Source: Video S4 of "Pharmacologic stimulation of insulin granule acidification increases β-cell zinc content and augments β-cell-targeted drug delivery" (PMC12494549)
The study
The authors study how zinc levels are controlled in insulin-producing β-cells of the pancreatic islet, using drugs, knockout mice and live imaging, with a view to targeting drugs to these zinc-rich cells.

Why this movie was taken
It is one of three matched conditions: vehicle (Video S3), 10 µM GR-46611 (this one), and GR-46611 plus 100 nM bafilomycin A1, a V-ATPase proton pump inhibitor (Video S5). GR-46611 is described as a serotonin 5-HT1D receptor agonist. Islets from Ins2-Cre; ROSA mT/mG mice were dispersed, plated and left to attach for 24 h. Green is membrane EGFP, marking β-cells; the red membrane Tomato of non-β-cells is not listed for this movie. Blue is TSQ, a membrane-permeable dye that fluoresces when it binds zinc. Drug and TSQ were added together and imaging on an Operetta CLS began immediately, covering 4 h. Single panel, no printed clock or scale bar. The supplement states 50 frames; the file has 60, so the exact frame interval is unsure.

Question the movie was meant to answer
How does the TSQ zinc signal behave over time in β-cells and other islet cells exposed to GR-46611?

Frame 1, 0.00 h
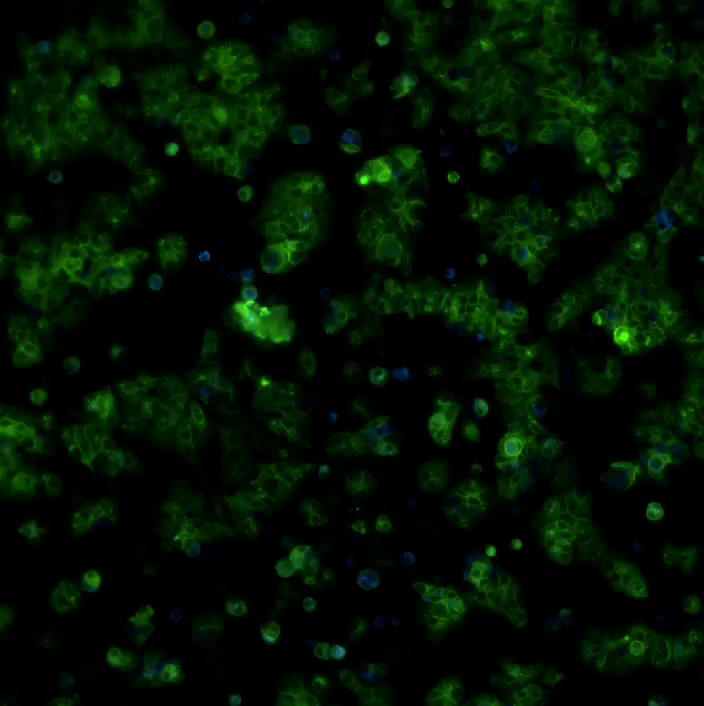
These are dispersed mouse islet cells that have reattached, mostly insulin-producing β-cells whose plasma membranes carry EGFP because Ins2-Cre has recombined the reporter. β-Cells are unusually zinc-rich: from other work, the transporter ZnT8 moves zinc into insulin granules, where it helps pack insulin as hexamers. The V-ATPase acidifies those granules, and the proton gradient is thought to help drive zinc loading. TSQ crosses membranes and fluoresces on binding zinc, so it reports accessible zinc rather than the cell's total. The experiment asks whether GR-46611 changes that pool, and in which cells; the bafilomycin condition tests whether any effect needs proton pumping.

At the start, β-cells have re-formed adherent sheets and clusters, with EGFP tracing their shared borders, while other cells remain single and rounded. TSQ is faint across most clustered β-cells. It is stronger in scattered cells, many of them rounded, some with an EGFP rim and others with little or none. The latter could be other islet cells, but without the Tomato channel their identity is open, and some rounded cells may be damaged or dying, with more exposed zinc or easier dye entry. Because dye and drug have only just been added, the weak β-cell signal probably reflects incomplete TSQ loading and does not show that zinc is low.

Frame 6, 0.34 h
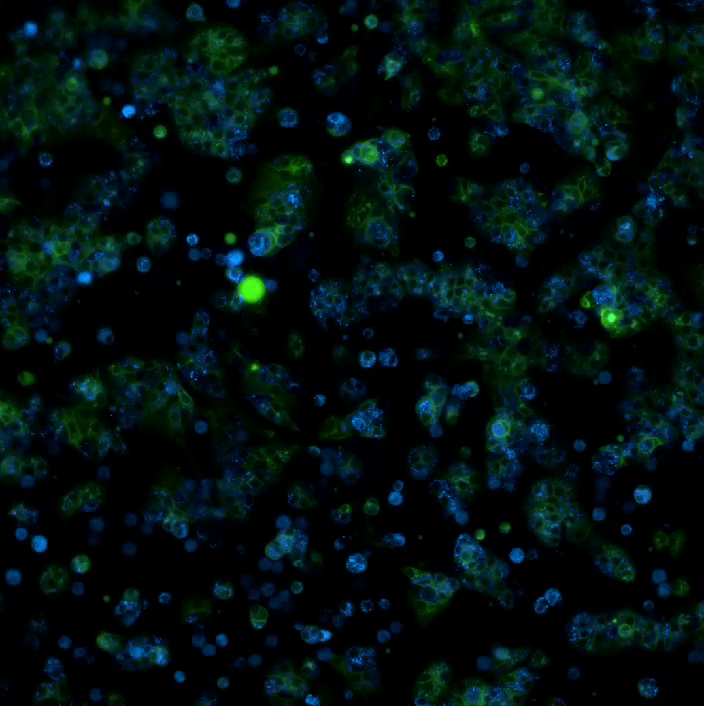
TSQ is now reaching and binding zinc throughout the culture, and in β-cells the zinc it detects is largely in vesicles. The signal climbs steadily over about 20 minutes, roughly sixfold in the EGFP-marked area. Within the sheets it emerges as scattered puncta by roughly 0.14 h, which then multiply and brighten inside the cell borders. These are probably insulin granules or clusters of them, though lysosomes or other acidic compartments could also hold zinc, and no organelle marker separates them. The matched vehicle movie rises about as fast over the same interval, so most of this early gain is probably dye loading and not GR-46611.

Many rounded cells with little EGFP also light up, often more diffusely. Most were probably present but unseen before dye entered, and some may be unhealthy.

One intensely green-fluorescent, irregular mass rounds into a smooth, featureless sphere by 0.20 h, about twice as wide as a typical isolated cell. An equally bright mass in the vehicle movie does the same over the same minutes, so GR-46611 is not needed. Such smooth rounding suggests a fluorescent droplet, perhaps lipid-rich debris softening as the plate warms, more than a living β-cell; a dead cell clump remains possible.

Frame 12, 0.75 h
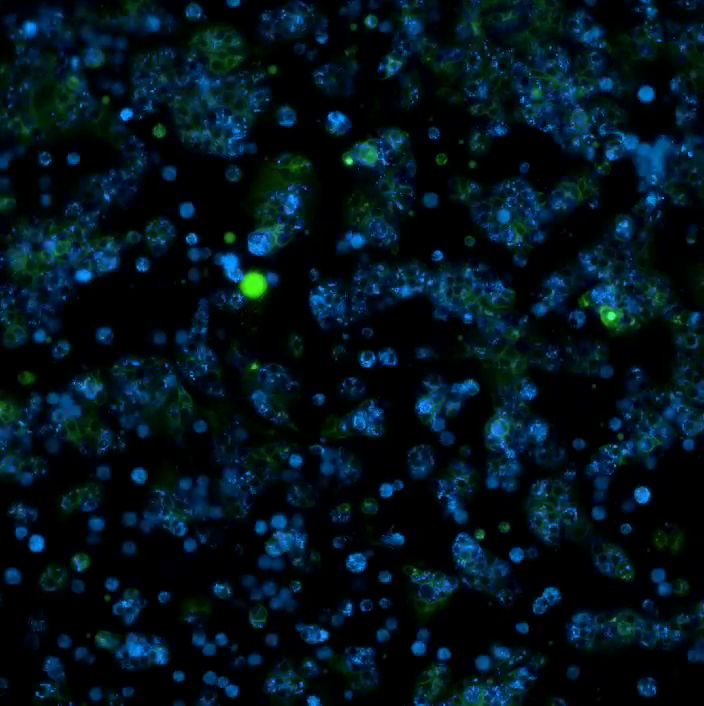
Β-Cells continue to gain vesicular TSQ signal, by about two thirds since 0.34 h, with no net fall yet under GR-46611. Puncta multiply and brighten gradually inside the EGFP-outlined sheets, which keep their shape. The vehicle movie gains about as much over this interval, so continued dye loading explains most of it. The EGFP borders have dimmed, mainly in the first 20 minutes. Bleaching may contribute, but the bafilomycin movie keeps far more EGFP, so acid-dependent quenching or breakdown of internalised EGFP is a possible addition.

Most diffuse rounded cells brighten gradually in place, as expected if they were awaiting dye. A second behaviour is abrupt and cell by cell: scattered cells with little or no EGFP become diffusely TSQ-positive between neighbouring time points, several rounded ones from about 0.54 h, then a lobed, spread patch beside a β-cell sheet at 0.68 h. That patch's shape suggests attached cells failing in place, since TSQ can also bind protein-held zinc (PMC10141224); some rounded cells may simply have drifted in and settled. Similar sudden cells and patches occur in vehicle, so GR-46611 is not required, and their identity and viability stay open without Tomato or a death marker.

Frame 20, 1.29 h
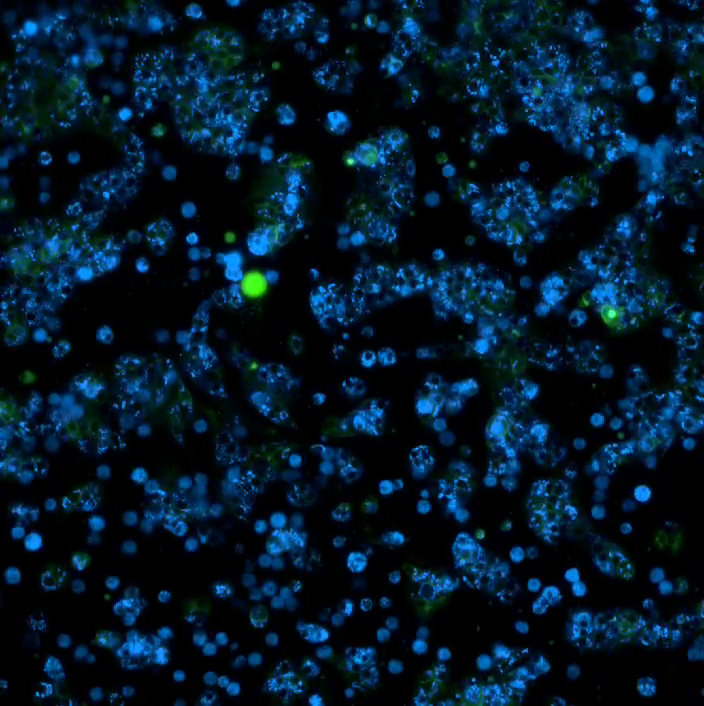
Β-Cells keep accumulating TSQ-accessible zinc in vesicles, with the signal up about 40% since 0.75 h. Within the EGFP-outlined clusters, puncta brighten steadily and merge into coarser clumps around dark, round centres, probably nuclei. The dye-positive compartment thus stays vesicular and outside the nucleus, with no sign of wholesale zinc release into the cytosol.

Diffusely labelled rounded cells are still brightening too, by about a third, so the two populations differ more in where TSQ signal sits than in how fast it grows. The shared rise points to continuing dye entry, and the vehicle β-cells gain about 40% over the same interval, so there is no clear drug-specific change in pace. The clumps could be fuller granules, granules gathering together, or zinc in lysosomes; these images cannot resolve which.

Abrupt events continue: a two-lobed diffuse patch appears on a β-cell strand by 0.95 h, and at least its brighter lobe persists, probably failing cells. Compact rounded cells also appear in previously empty gaps by 0.95 and 1.22 h, perhaps settling from the medium.

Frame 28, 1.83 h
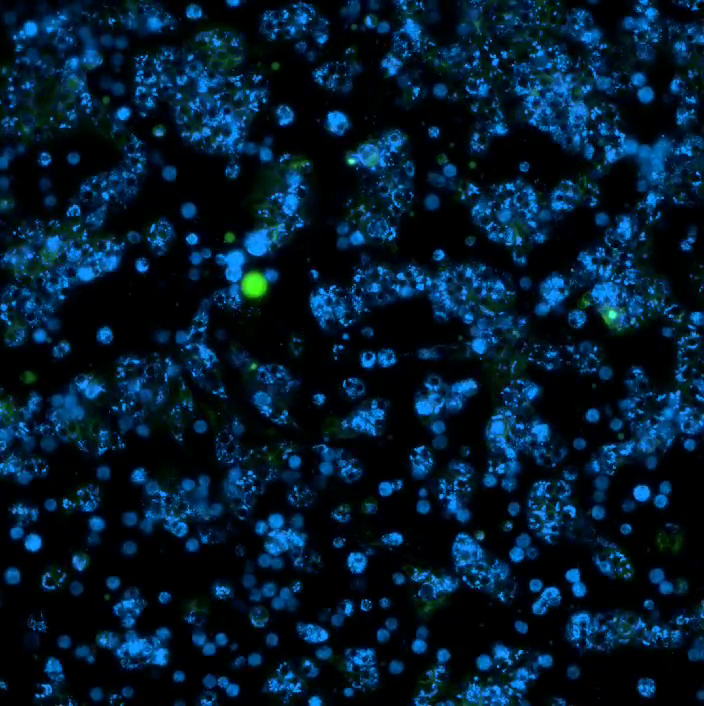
Β-Cells are still accumulating TSQ-accessible zinc in vesicular compartments, nearly two hours after dye and drug were added, but more slowly: the signal gains about 17% over this half hour. In the EGFP-outlined clusters, bright spots grow thicker and more continuous around the dark, probably nuclear centres. Isolated diffuse cells have slowed further, gaining about 10%, and roughly half barely change. The contrast between the populations is therefore real but modest, and vehicle β-cells slow in the same way, which favours dye loading over a GR-46611 effect on pace. Only the brightest clumps reach the display limit, so hidden gains are confined to them.

The zinc signal has not spilled into the cytosol across the sheets, so most β-cells appear to keep their vesicles intact. The two-lobed diffuse patch on the β-cell strand stays confined; its brighter lobe persists while the paler one fades, as expected if a failed cell loses its contents, though a focus change could look the same. EGFP rims continue to dim gradually. A few compact rounded cells join others in the gaps by 1.36–1.49 h, consistent with settling.

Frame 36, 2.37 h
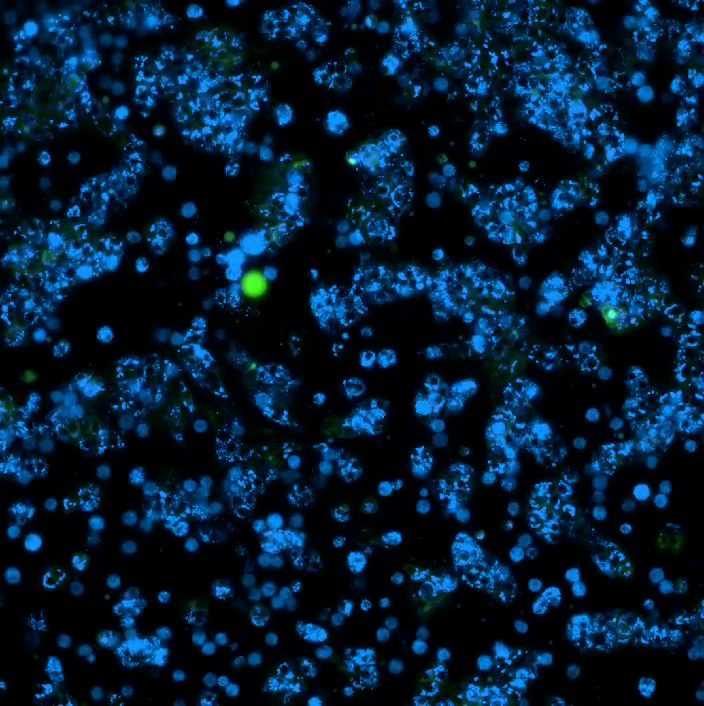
Β-Cells are still enriching the vesicular pool that TSQ detects, but the visible gain is now modest, about 10% over this half hour: puncta thicken into chunkier clumps around the dark, probably nuclear centres rather than appearing in new places. The vesicular pool may be approaching a balance of zinc loading, dye binding and loss, although near-saturated clumps could hide a continuing rise. Isolated diffuse cells gain slightly less, so β-cells have had more than two hours under GR-46611 without a visible net loss of zinc signal or widespread leakage into the cytosol.

Local changes continue against this background. At the end of the elongated cell group nearest the smooth sphere, one large rounded cell is uniformly bright and shifts toward the diffusely labelled lobes beside the sphere. It may be a failing cell, but its signal is at the display limit, so puncta inside it could be hidden. In a slender cell beside the β-cell strand, the trailing process fades while the puncta gather at one end, probably retraction or a focus change. The earlier failed-looking patch stays confined, so damage is not visibly spreading to its neighbours.

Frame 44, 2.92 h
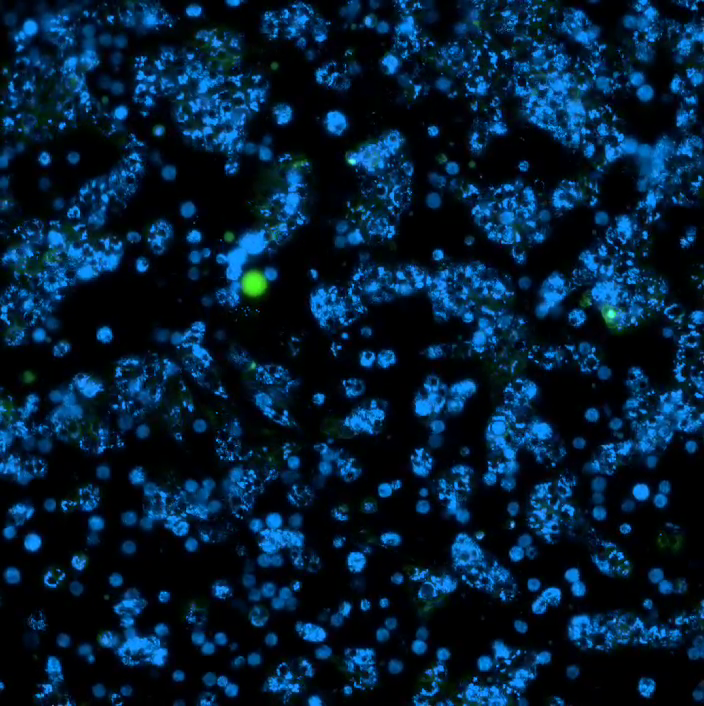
Β-Cells are approaching a plateau in TSQ-accessible vesicular zinc: over this half hour the signal still creeps up, by about 6%, in nearly all clusters, while puncta rearrange slightly around the dark, probably nuclear centres. This supports the earlier suggestion that zinc loading, dye binding and loss are nearing balance, although the few clumps at the display limit could hide a further rise. Diffuse rounded cells slow in the same way. The signal stays punctate, so nearly three hours in GR-46611 has neither emptied these compartments nor caused widespread leakage into the cytosol. Vehicle β-cells slow alike, so the flattening is more likely completed dye loading than a finished drug response.

The cells remain dynamic within this steadier zinc pattern. The uniformly bright rounded cell at the end of the elongated group stretches and meets the diffusely labelled lobes beside the smooth sphere, so that they form one continuous bright band, and puncta elsewhere in the group redistribute. Fine puncta near the sphere become slightly clearer; these could lie in a thin cell edge or be shed material. The sphere itself stays rounded, and the diffuse labelling does not spread along the adjoining β-cell strand.

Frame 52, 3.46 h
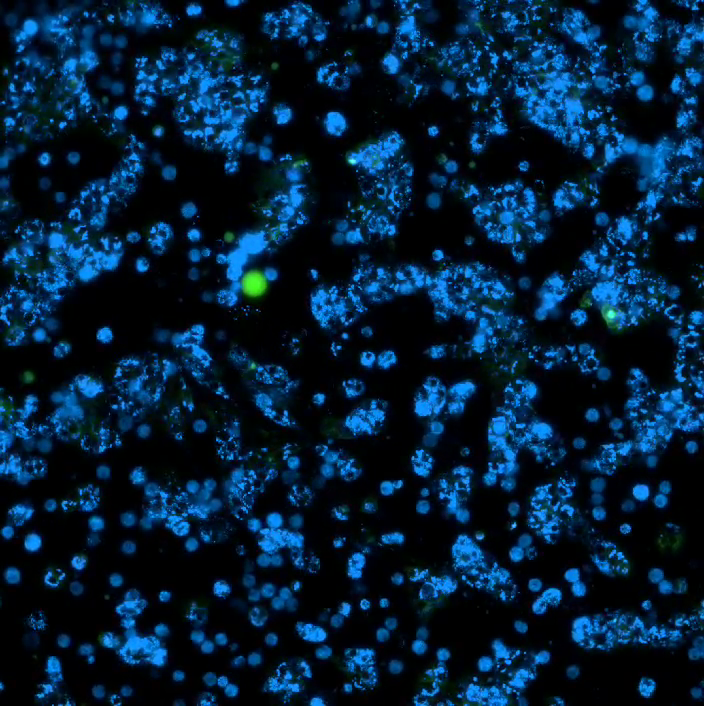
Β-Cells hold their TSQ-accessible vesicular zinc close to a plateau, with only a slight further gain of about 4% over this half hour. Puncta in the EGFP-marked clusters shift and regroup around the dark, probably nuclear centres. This persistence favours a near-balance of zinc loading, dye binding and loss, although display saturation could still hide slow changes in the brightest clumps. After almost three and a half hours in GR-46611, the label remains mainly punctate, so the compartments have neither emptied nor leaked broadly into the cytosol. In the matched bafilomycin movie, β-cells have by now lost most of the TSQ signal they first gained, so holding it probably depends on V-ATPase acidification.

Cells still adjust locally. The elongated group that narrowed earlier now looks looser, so that narrowing was probably a reversible shape or focus change. The sphere and the bright band beside it stay put, and most isolated diffuse cells remain steady, giving no sign that cell failure is spreading.

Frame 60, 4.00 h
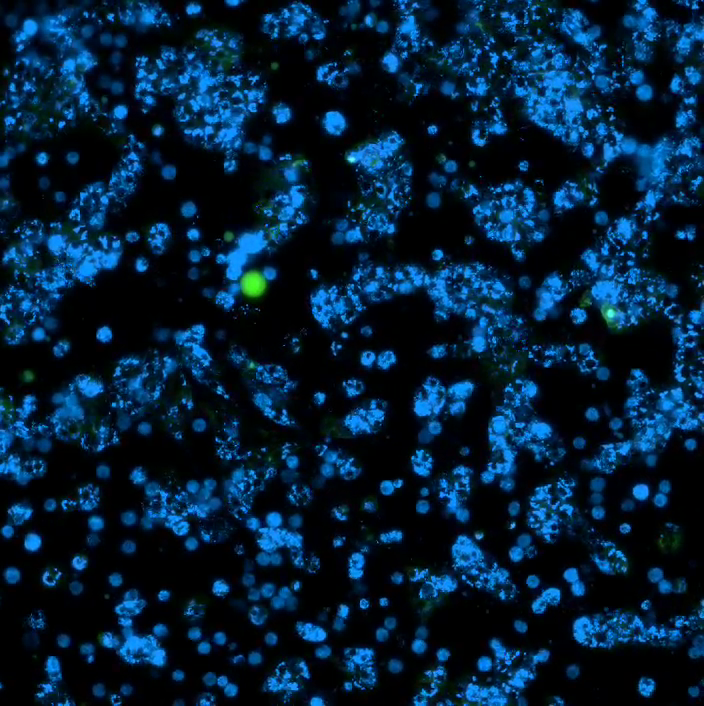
Β-Cells end the four hours with their TSQ-accessible vesicular zinc on the plateau, changing by only about 1% in the last half hour. Puncta in the clusters shift and regroup slightly around the dark, probably nuclear centres, though saturation still limits the brightest clumps. The continued small movements suggest that many cells remain active and keep their zinc compartmentalised. In the elongated group above the smooth sphere, the labelled vesicles separate into more distinct clumps, probably through vesicle movement or a small change in shape. The sphere, its diffusely labelled neighbours and most isolated rounded cells are essentially unchanged.

Over the whole movie, β-cells built up a vesicular signal quickly for about two hours, then ever more slowly, while diffuse cells followed a similar course and flattened only slightly earlier. The vehicle movie shows nearly the same time course and a similar final level, so this movie's rise is mostly what TSQ loading alone produces, and any effect of GR-46611 is too small to see this way. With bafilomycin added, the signal rises for under an hour and then falls to roughly a quarter of its peak, so keeping it probably needs V-ATPase activity, though without a bafilomycin-only movie this cannot be tied to GR-46611.

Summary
Β-Cells concentrate zinc in vesicles. From other work, ZnT8, a zinc/proton antiporter (PMC7428307), loads it into insulin granules, where it helps pack insulin, and V-ATPase acidification is thought to support loading. TSQ reports the zinc it can reach, both free and protein-bound (PMC10141224), not the total. At 0.00 h, EGFP-outlined β-cell clusters carry little TSQ signal. Puncta emerge by about 0.14 h, multiply through 0.75 h, and by 1.29–1.83 h form coarse clumps around dark, probably nuclear centres. Half-hourly gains shrink from about 40% (0.75–1.29 h) to 17% by 1.83 h, 6% by 2.92 h and about 1% by 4.00 h, with only a few per cent of the β-cell area at the display limit. Diffusely labelled rounded cells follow a similar curve, slowing slightly earlier. The β-cell signal stays mostly punctate, so there is no sign of widespread zinc release into the cytosol. A few patches become diffusely bright, probably through local damage, and rounded cells appear in gaps, probably settling. EGFP fades, mostly early, so later β-cell identity rests partly on the early frames; bleaching is unlikely to be the whole cause, because the bafilomycin movie keeps far more EGFP.

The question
Under GR-46611, TSQ signal in β-cells rises strongly from 0.00 to 1.83 h, slows by 2.37 h and is nearly flat from 2.92 to 4.00 h, mostly in puncta. Rounded cells with little EGFP also brighten, often diffusely. They cannot be called other islet cells, because Tomato is not shown and some may be β-cells, damaged or dead. The movies do not show that GR-46611 caused the rise: the matched vehicle movie has nearly the same time course and ends within about 10% of this level, and in a second vehicle and GR-46611 pair the drug-treated β-cells end lower. With one field per movie and unknown display scaling, small drug effects remain untested. With bafilomycin added, β-cell signal rises for under an hour and then falls to about a quarter of its peak, so holding it probably needs V-ATPase activity; whether that concerns GR-46611 needs a bafilomycin-only control. Times are approximate to one frame: ten of the file's 60 frames are near-repeats, consistent with the stated 50, about five minutes apart over 4 h.

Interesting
1. β-Cells within one culture differ in TSQ signal: at 1.83 h, the brightest parts of EGFP-positive clusters carry about three times the signal of the weakest. They may differ in granule content or maturity, or lie outside the focal plane. I am confident of the difference but not its cause. Z-stacks followed by insulin and ZnT8 staining of the same cells would test this.

2. An intensely green-fluorescent mass rounds into a smooth sphere by 0.20 h and keeps most of its fluorescence to 4.00 h while β-cell borders fade. The vehicle movie has a matching one, so it is not a drug response. Its size, about two cell widths, and featureless interior suggest a droplet, perhaps lipid-rich debris softening as the plate warms; a dead clump is possible. Imaging it outside the EGFP spectrum and with a lipid dye would help.

3. Some cells and patches turn diffusely TSQ-positive abruptly, notably beside a β-cell sheet at 0.68 h, and stay confined. Membrane failure exposing protein-bound zinc is plausible, with moderate confidence; settling cells are an alternative in places. Similar events occur in vehicle, fewer and often later in its one field, which is too little to show toxicity. Propidium iodide with faster imaging in replicate wells would test both failure and drug toxicity.

